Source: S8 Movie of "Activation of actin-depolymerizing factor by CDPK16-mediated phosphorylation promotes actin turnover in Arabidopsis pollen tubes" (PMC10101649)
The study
The authors ask whether CDPK16, a calcium-dependent protein kinase, acts on ADF7, a pollen member of the ADF/cofilin family, and what this means for actin filaments in the test tube and in pollen tubes.

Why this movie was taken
It is one of four in vitro conditions filmed the same way: actin alone, actin with CDPK16, actin with ADF7, and actin with both (this movie). There are no cells. Rabbit muscle actin filaments (150 nM, 50% labelled with Oregon Green, shown in grey) are held on a chamber surface treated with NEM-myosin. ADF7 (500 nM), first incubated with CDPK16 (125 nM) in phosphorylation buffer for 30 min, is injected and imaging by TIRF microscopy, which lights only a thin layer at the glass, starts immediately. Single panel, one frame every 3 s, clock printed from 0 to 297 sec. Scale bar 10 µm. Any white arrows were added by the authors.

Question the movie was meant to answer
What happens to individual actin filaments over about five minutes when both ADF7 and CDPK16 are present?

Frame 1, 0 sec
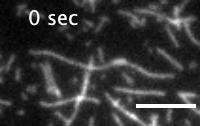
Actin filaments are the substrate here: two-stranded helical polymers whose subunits hydrolyse ATP and release phosphate as they age. NEM-myosin, a motor locked onto actin, tethers them to the glass, so a break shows as a gap in a filament that stays in place, and loss of subunits as an end that retracts. From other work, ADF/cofilins bind cooperatively to the ADP-rich sides of filaments, change their twist, and sever them mostly at borders between decorated and bare stretches; they can also speed subunit loss from ends. Phosphorylation near the N-terminus inhibits many family members, but whether CDPK16 weakens, strengthens or leaves ADF7 unchanged is what this experiment asks. Neither protein is labelled, so only their effect on actin can be seen.

At 0 sec the longer filaments are largely intact. One gently curved filament runs unbroken for roughly 24 µm, with straighter ones several micrometres long around it. Brighter spots where filaments cross, and brighter stretches along some, probably reflect overlap or bundling. Short pieces already lie among them, so shortness alone cannot be credited to ADF7; the evidence will be new gaps and shrinking ends. The thin filament end in the close-up is a good reference for both.

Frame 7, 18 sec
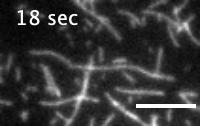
The actin filaments are moving on their tethers, but no clear severing is visible yet. The long filament still spans about 24 µm with no gap and both ends in place, while its middle bends sideways, as expected of a semiflexible polymer held at scattered NEM-myosin sites. Its bright stretch separates into a short filament lying alongside, which confirms overlap there.

Near its right end, a filament about 5 µm long keeps its upper end in place while the rest swings round between 12 and 15 sec to meet the long filament, probably pivoting on one tether after another let go. It looks slightly shorter afterwards, but the overlap hides its end, so loss of subunits cannot be claimed. Above, several micrometres of filament appear within 3 sec, far too fast for growth at 150 nM actin; it probably settled or swung into the TIRF layer.

ADF7 may still be binding, or may be inhibited; 18 sec cannot separate these.

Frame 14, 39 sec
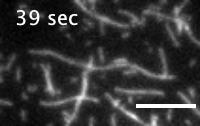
Most actin filaments are still whole, but one may now have broken near its free end. The long diagonal filament above the 24 µm one swings sideways, then bends sharply near its tip at 33 sec. By 39 sec a piece just over 1 µm long lies where the bent tip was, separated by a gap from the parent filament. This fits severing at a strained site, perhaps the edge of an ADF7-decorated stretch. One break is weak evidence of ADF7 activity, though: the parent is not clearly shorter than at 18 sec, so the piece could be a separate filament, or a tip that had been outside the TIRF layer.

The long filament keeps its full length and both ends. The filament beside its right end pivots again about its upper end and measures about 5 µm at 30 sec, so its earlier apparent shortening was probably overlap, not subunit loss. Rapid depolymerisation from ends is not evident so far.

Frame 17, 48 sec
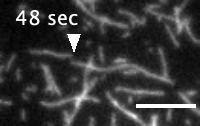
The long actin filament is severed, the first unambiguous break in this movie. It is continuous at 39 sec, but by 42 sec a gap has opened between its left shoulder and the crossing filament, where the authors' arrow points. The new ends move apart sideways, and the left fragment straightens by 45 sec, as a bent filament would once freed from its neighbour.

The fragments, about 7 and 17 µm, still add up to roughly the original 24 µm at 48 sec, so the filament was cut with little subunit loss; neither new end visibly retracts. This suggests ADF7 can still sever after CDPK16 treatment, perhaps at the edge of a decorated stretch, though mechanical strain or illumination damage could also break one filament. A single cut cannot show whether the kinase changed its activity.

The earlier suspected break stays unsettled: that piece touches the parent's tip again at 42–45 sec but lies apart at 48 sec, so it is a separate piece whose origin in a cut is unproven. The bright vertical filament splays apart, so it was probably two filaments.

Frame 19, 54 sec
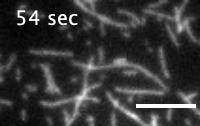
The cut actin filament stays cut, and its two pieces now fluctuate independently with little subunit loss. At 51 sec the new ends swing back almost end to end, so they look nearly joined, but by 54 sec they are clearly apart again. Filament ends can anneal, but this contact did not last, and the renewed separation supports real severing. The left piece is now straight and still about 7 µm long, so neither of its ends has measurably shortened.

The right piece, still roughly 17 µm, bows more strongly in its middle while its far end swings away from the 5 µm filament, whose lower end is now free and which also keeps its length. A loosened tether, or one fewer, would probably allow this. The bright bump is the long piece passing over a short filament.

No further clear break appears. Whatever ADF7 is doing after CDPK16 treatment, severing here is still sparse, and rapid end depolymerisation is not visible.

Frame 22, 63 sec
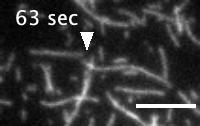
A second cut has probably been made in the long actin filament, about 2-3 µm from the first. Until 57 sec the right piece reached about 3 µm past the crossing filament; that free end swings up by 60 sec. At 63 sec only a stub remains at the crossing, while the left piece has grown from about 7 to 9 µm, with the authors' arrow at the new gap.

Subunit addition cannot explain this: 2 µm is roughly 700 subunits in 3 s, against a few expected at 150 nM actin. More likely, the free end met the left piece, annealed or merely lined up with it, and broke near the crossing, where a pinned filament bends most. Faint signal still bridges the gap, so a sharply bent, unbroken end is possible. The pieces total about 23-24 µm, so depolymerisation remains undetectable.

The crossing filament brightens because a neighbouring branch folds onto it, not because it gained actin.

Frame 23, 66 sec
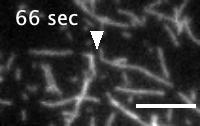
The long actin filament breaks again, this time on the other side of the crossing filament, where the authors' arrow now points. At 63 sec its right piece still joined the bright crossing point. By 66 sec it has come away, leaving a gap of roughly 1 µm, while its far end stays in place. The freed end seems to turn up sharply, but a short filament already lay there and probably overlaps it.

The left piece is back to about 7 µm, so the 2 µm it seemed to gain at 63 sec was not stably annealed: that segment probably only lined up with it, or its joint reopened. The segment may now be the hooked tip on the crossing filament, though that filament's own branch could also form it. The right piece is about 13 µm, so a fragment of a few micrometres accounts for the missing length without depolymerisation.

Repeated breaks near one crossing fit ADF7 severing where bending adds strain, but entanglement alone could localise them.

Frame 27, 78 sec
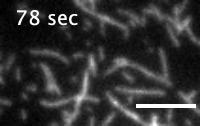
The severed actin pieces persist and fluctuate more than they shrink. From 69 to 75 sec the left piece again seems about 9 µm long, with a kink where its end overlaps another. By 78 sec it has bent away, still about 7 µm, leaving a segment of 1.5-2 µm behind. The hook on the crossing filament vanishes as this segment lines up with the left piece, so the hook was probably that segment. Brief annealing and re-cutting is possible, but overlap is simpler.

The right piece's cut end swings down, confirming that the upturned tip was a separate short filament. It still measures about 12-13 µm, so no clear subunit loss.

The crossing filament opens into two strands at 69 sec. From 72 sec one ends partway down, leaving a 3-4 µm upper piece, probably a new break, though its lower part could have folded back onto its neighbour. This would fit severing by the kinase-treated ADF7, with end depolymerisation still undetected.

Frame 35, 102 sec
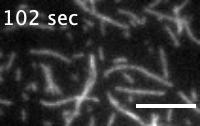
No new clear break appears over these 24 s, and the severed actin pieces neither shrink nor disappear. The left piece stays about 7 µm, with its 1.5-2 µm segment still lying separately beyond it, and the right piece about 12 µm along its bend. The 5 µm filament is also unchanged. A short filament separates from the right piece's bump, confirming overlap there. ADF7 activity after CDPK16 treatment is therefore intermittent here, without obvious end depolymerisation.

The crossing filament makes its earlier break uncertain. At 87 sec a free strand points away from the crossing; by 90 sec it reaches the upper piece, and the two look continuous through 102 sec. The ends may have annealed, but the strand could merely overlap the upper piece, or may never have been cut and had partly left the TIRF layer.

From 90 sec, several micrometres of filament appear near the left fragment, too fast for growth, so it probably settled from solution.

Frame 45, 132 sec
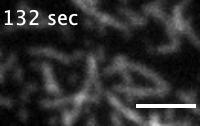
Severing continues: the 5 µm actin filament near the right piece's far end, intact through 105 sec, is probably cut by 108 sec. About 3 µm stays near its original upper end but now lies crosswise. A loose piece of about 1.5 µm, where the filament's lower half had been, roughly accounts for the rest. That piece turns, dwindles to a spot by 123 sec and is gone by 126 sec. It loses most of its length in about 10 s, more than 30 subunits per second, whereas human ADF removes at most about 17 per second from barbed ends and 4 from pointed ends (PMC5505869). It therefore more likely tilted off the glass and diffused away than depolymerised. Severing by the kinase-treated ADF7 fits, though strain or light damage could also break the parent.

The 1.5-2 µm segment beyond the left piece turns independently, so the two are not annealed. The crossing filament opens into two strands at 108 sec and again from 117 sec, one running from the upper piece to a free end, so the break suggested at 78 sec is unsupported. At 126 sec this strand lines up with a neighbouring filament, a contact too brief to show annealing.

The dim, broad filaments at 132 sec reflect lost focus, not depolymerisation.

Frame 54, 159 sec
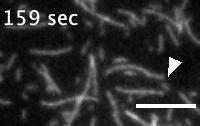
The right actin piece is probably severed again near its far end, at the authors' arrow. Through 156 sec it arches over to almost touch the filament below; by 159 sec this arm has sprung upward, leaving a scrap of about 1 µm at the contact. The arm now measures about 10-10.5 µm, so the scrap roughly accounts for the lost length without depolymerisation. This fits ADF7 severing at a strained tip, although two touching filaments coming apart would look similar.

Below it, a long filament parts from its brighter continuation at 153 sec, lines up with it at 156 sec and parts again by 159 sec. Its swung-out portion is longer than the stretch now missing, so overlapping filaments are probably meeting and separating, not being cut.

The 1.5-2 µm segment beyond the left piece is gone by 135 sec, and a curved piece of similar length now lies above the crossing filament's top. The segment probably let go and was caught again there, although a newcomer from solution would look the same.

The roughly 3 µm crosswise remnant touches a neighbouring tip at 144 sec, then pivots about its tethered end by 150 sec, so the contact did not anneal. It keeps nearly its full length, as does the 7 µm left piece. Restored focus confirms that the dimming at 132 sec was optical.

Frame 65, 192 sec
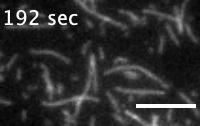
The right actin piece keeps meeting and parting from the scrap at its far end. Its arm is back on the scrap by 162 sec, and the two look joined through 171 sec, with a kink between them. At 174 sec, the authors' second arrow, they are coming apart; they touch again at 183 sec, stand clearly apart at 186 sec, and line up from 189 sec, spanning about 12 µm, roughly the sum of both parts. Annealing followed by renewed ADF7 severing is possible, but reversible overlap is simpler. The scrap's persistence supports a separate fragment, though not its origin in a cut at 159 sec.

The crossing filament may have been severed below the crossing. Its lower arm runs on into short pieces at 171 sec, swings off them from 174 to 180 sec, and meets them again at 183 sec. At 186 sec only a stub of roughly 3 µm remains beside them, and it still brushes them at 192 sec. A cut or the parting of two touching filaments would look alike.

The left piece remains about 7 µm and the filament beneath the right piece about 8 µm, so fast end depolymerisation is still undetected.

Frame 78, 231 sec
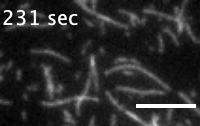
Severing remains sparse, and the clearest losses are among short actin filaments. A roughly 3 µm filament to the left of the left piece loses about 1.3 µm from its upper end between 192 and 198 sec, then stays short through 231 sec. That loss equals almost 500 subunits in 6 s, followed by a halt, so it fits a cut by ADF7 whose tip diffused away better than steady depolymerisation. A tip that lifted out of the TIRF layer would look similar. A short filament beside the crossing filament's top swings round at 210-213 sec and is only a spot from 216 sec, again too abrupt for loss from its ends.

The stub below the crossing, about 3 µm long and free of its neighbours by 201 sec, begins to retract after 219 sec and has lost roughly 0.5 µm by 231 sec. This slower change is the first that could be subunit loss from an end, though a lifting tip is not excluded.

The right piece stays continuous with its former scrap at about 12 µm throughout, so annealing becomes more plausible, though side-by-side tethering is still possible. Below it, a swinging filament lines up with a brighter one at 207, 222 and 231 sec. It parted by the next frame after the first two contacts, so these did not anneal.

The left piece (7 µm) and the filament beneath the right piece (8 µm) are unchanged.

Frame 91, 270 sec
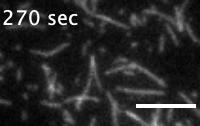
Severing continues, with a well-supported cut in an actin filament of about 9 µm that lies across the lower arm of the crossing filament. It is continuous through 255 sec, but by 258 sec a narrow gap opens on the left of that junction, and the left part tilts away. The ends swing into line at 267 sec, looking joined, and are offset again at 270 sec. The fragments, about 3 and 6 µm, add up to the original length, so this fits a cut by ADF7 without measurable subunit loss, although strain, light damage or separation of two aligned filaments remains possible.

The stub below that junction behaves differently: it shortens by a further 0.7 µm or so between 231 and 249 sec, then holds at about 2 µm. Counting from 219 sec, it has lost a little over 1 µm in 30 s, roughly 14 subunits per second. Human ADF can remove up to about 17 per second from barbed ends (PMC5505869), so end depolymerisation is possible here. A tip lifting from the glass, or small unseen cuts, could look similar.

The right piece and its scrap come apart repeatedly between 243 and 258 sec, then overlap by 261 sec with a brighter tip. This favours side-by-side overlap over annealing. The swinging filament also leaves its brighter neighbour by 234 sec, so no stable joint formed.

The left piece reverses its bend yet remains 7 µm, and the filament beneath the right piece remains 8 µm.

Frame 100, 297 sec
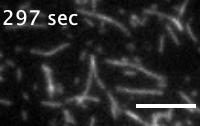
No new clear cut appears in these last 27 s; the actin fragments mostly swing, touch and part. The 3 and 6 µm fragments nearly realign at 279 sec but remain separate at 297 sec, which strengthens the reading of a cut. The right piece's arm now meets its scrap at almost a right angle, too sharp a bend for an ordinary intact filament, although ADF-decorated actin is more flexible; a separate fragment remains likelier. One strand of the crossing filament clearly touches a neighbouring filament only in the last frame, so annealing cannot be judged.

The left piece (7 µm) and the filament beneath the right piece (8 µm) have kept their lengths, so those ends did not depolymerise fast. The stub below the crossing swings sideways and ends at about 1.5 µm, the one cut arm that has clearly become shorter.

Over five minutes, filaments were cut intermittently and their fragments mostly persisted, so ADF7 treated with CDPK16 probably still severs. In the companion movies the long filaments with actin alone or actin plus CDPK16 stay whole for 297 sec, which makes light damage or the kinase itself an unlikely sole cause. ADF7 alone also cuts filaments. Whether CDPK16 raised or lowered its activity needs counts over many fields.

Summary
Actin filaments held on NEM-myosin tethers bend and swing with thermal motion while ADF7, pre-incubated with CDPK16, acts on them unseen. From other work, ADF/cofilins bind cooperatively along ADP-actin and sever it mostly at borders of decorated stretches (PMC7961102).

The long filament of about 24 µm is whole at 39 sec and clearly cut by 42 sec. It separates again beside the crossing filament by 66 sec, leaving pieces of about 7 and 12-13 µm with a short segment between. A further cut is probable in the 5 µm filament (by 108 sec) and well supported in a 9 µm filament (by 258 sec). The crossing filament's lower arm may be cut, but it leaves and rejoins its continuation between 174 and 186 sec. The events at 63, 159 and 174 sec at the authors' arrows may be fragments meeting and parting.

Fragments mostly persist. The 7 µm piece and the uncut 8 µm filament keep their lengths to 297 sec. Several short pieces vanish or shorten too abruptly for end loss, probably by cutting or diffusing away. One cut or freed arm, the stub below the crossing, retracts more slowly, by a little over 1 µm between 219 and 249 sec. No contact proved to be stable annealing.

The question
With both proteins present, single filaments are cut intermittently, a handful of times in this field over five minutes, and their larger pieces remain. Frames at 39-54, 66-78 and 252-297 sec show the best cuts; comparing 54 with 297 sec shows the stable 7 µm piece. Traceable filament in the field falls by roughly 15%, mostly late, while it stays nearly level in the actin-alone and ADF7-alone movies. Short pieces leaving the surface could explain much of this.

The companion movies help with cause. With actin alone or actin plus CDPK16, the long filaments stay whole for 297 sec, so the cuts here most likely need ADF7. With ADF7 alone, the authors' arrows mark about three sites, the first at 75 sec; here they mark five events, the first at 42 sec. CDPK16 therefore does not abolish severing. This field also starts with about a third more filament, so the marks per length are similar (about 0.04 against 0.03 per µm), and one field each cannot show whether CDPK16 strengthens or spares ADF7. Neither decoration nor phosphorylation is visible. Counting breaks per filament length and time over many fields would decide it.

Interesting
1. The cuts at 42, 66 and 258 sec lie at or within about 4 µm of filament crossings. Crossings may concentrate bending and so favour severing, but a crossing is not enough: two long filaments cross in the actin-alone movie and stay whole for 297 sec. Confidence is low to moderate, because few events were seen and overlaps confuse them. Test: map breaks against crossings and curvature at different tether densities, with and without ADF7.

2. The 7 µm piece keeps its outer half in place while its inner arm bends one way at 192 sec and the other at 297 sec, with a marked kink. The arm probably pivots at its last tether, but ADF7 decoration, which softens actin in related proteins, could make a local hinge. Confidence in softening is low. Test: measure persistence length with labelled ADF7.

3. Most cut ends do not visibly retract, but the stub below the crossing does, at roughly 14 subunits per second for 30 s before slowing. Human ADF removes up to about 17 per second from barbed ends and 4 from pointed ends (PMC5505869), so this could be ADF7 acting at one barbed end, with tethers, polarity or decoration sparing the others. Confidence is low, because a tip lifting from the glass would look similar. Test: track polarity-marked ends in microfluidic flow, using phosphomimetic and non-phosphorylatable ADF7.

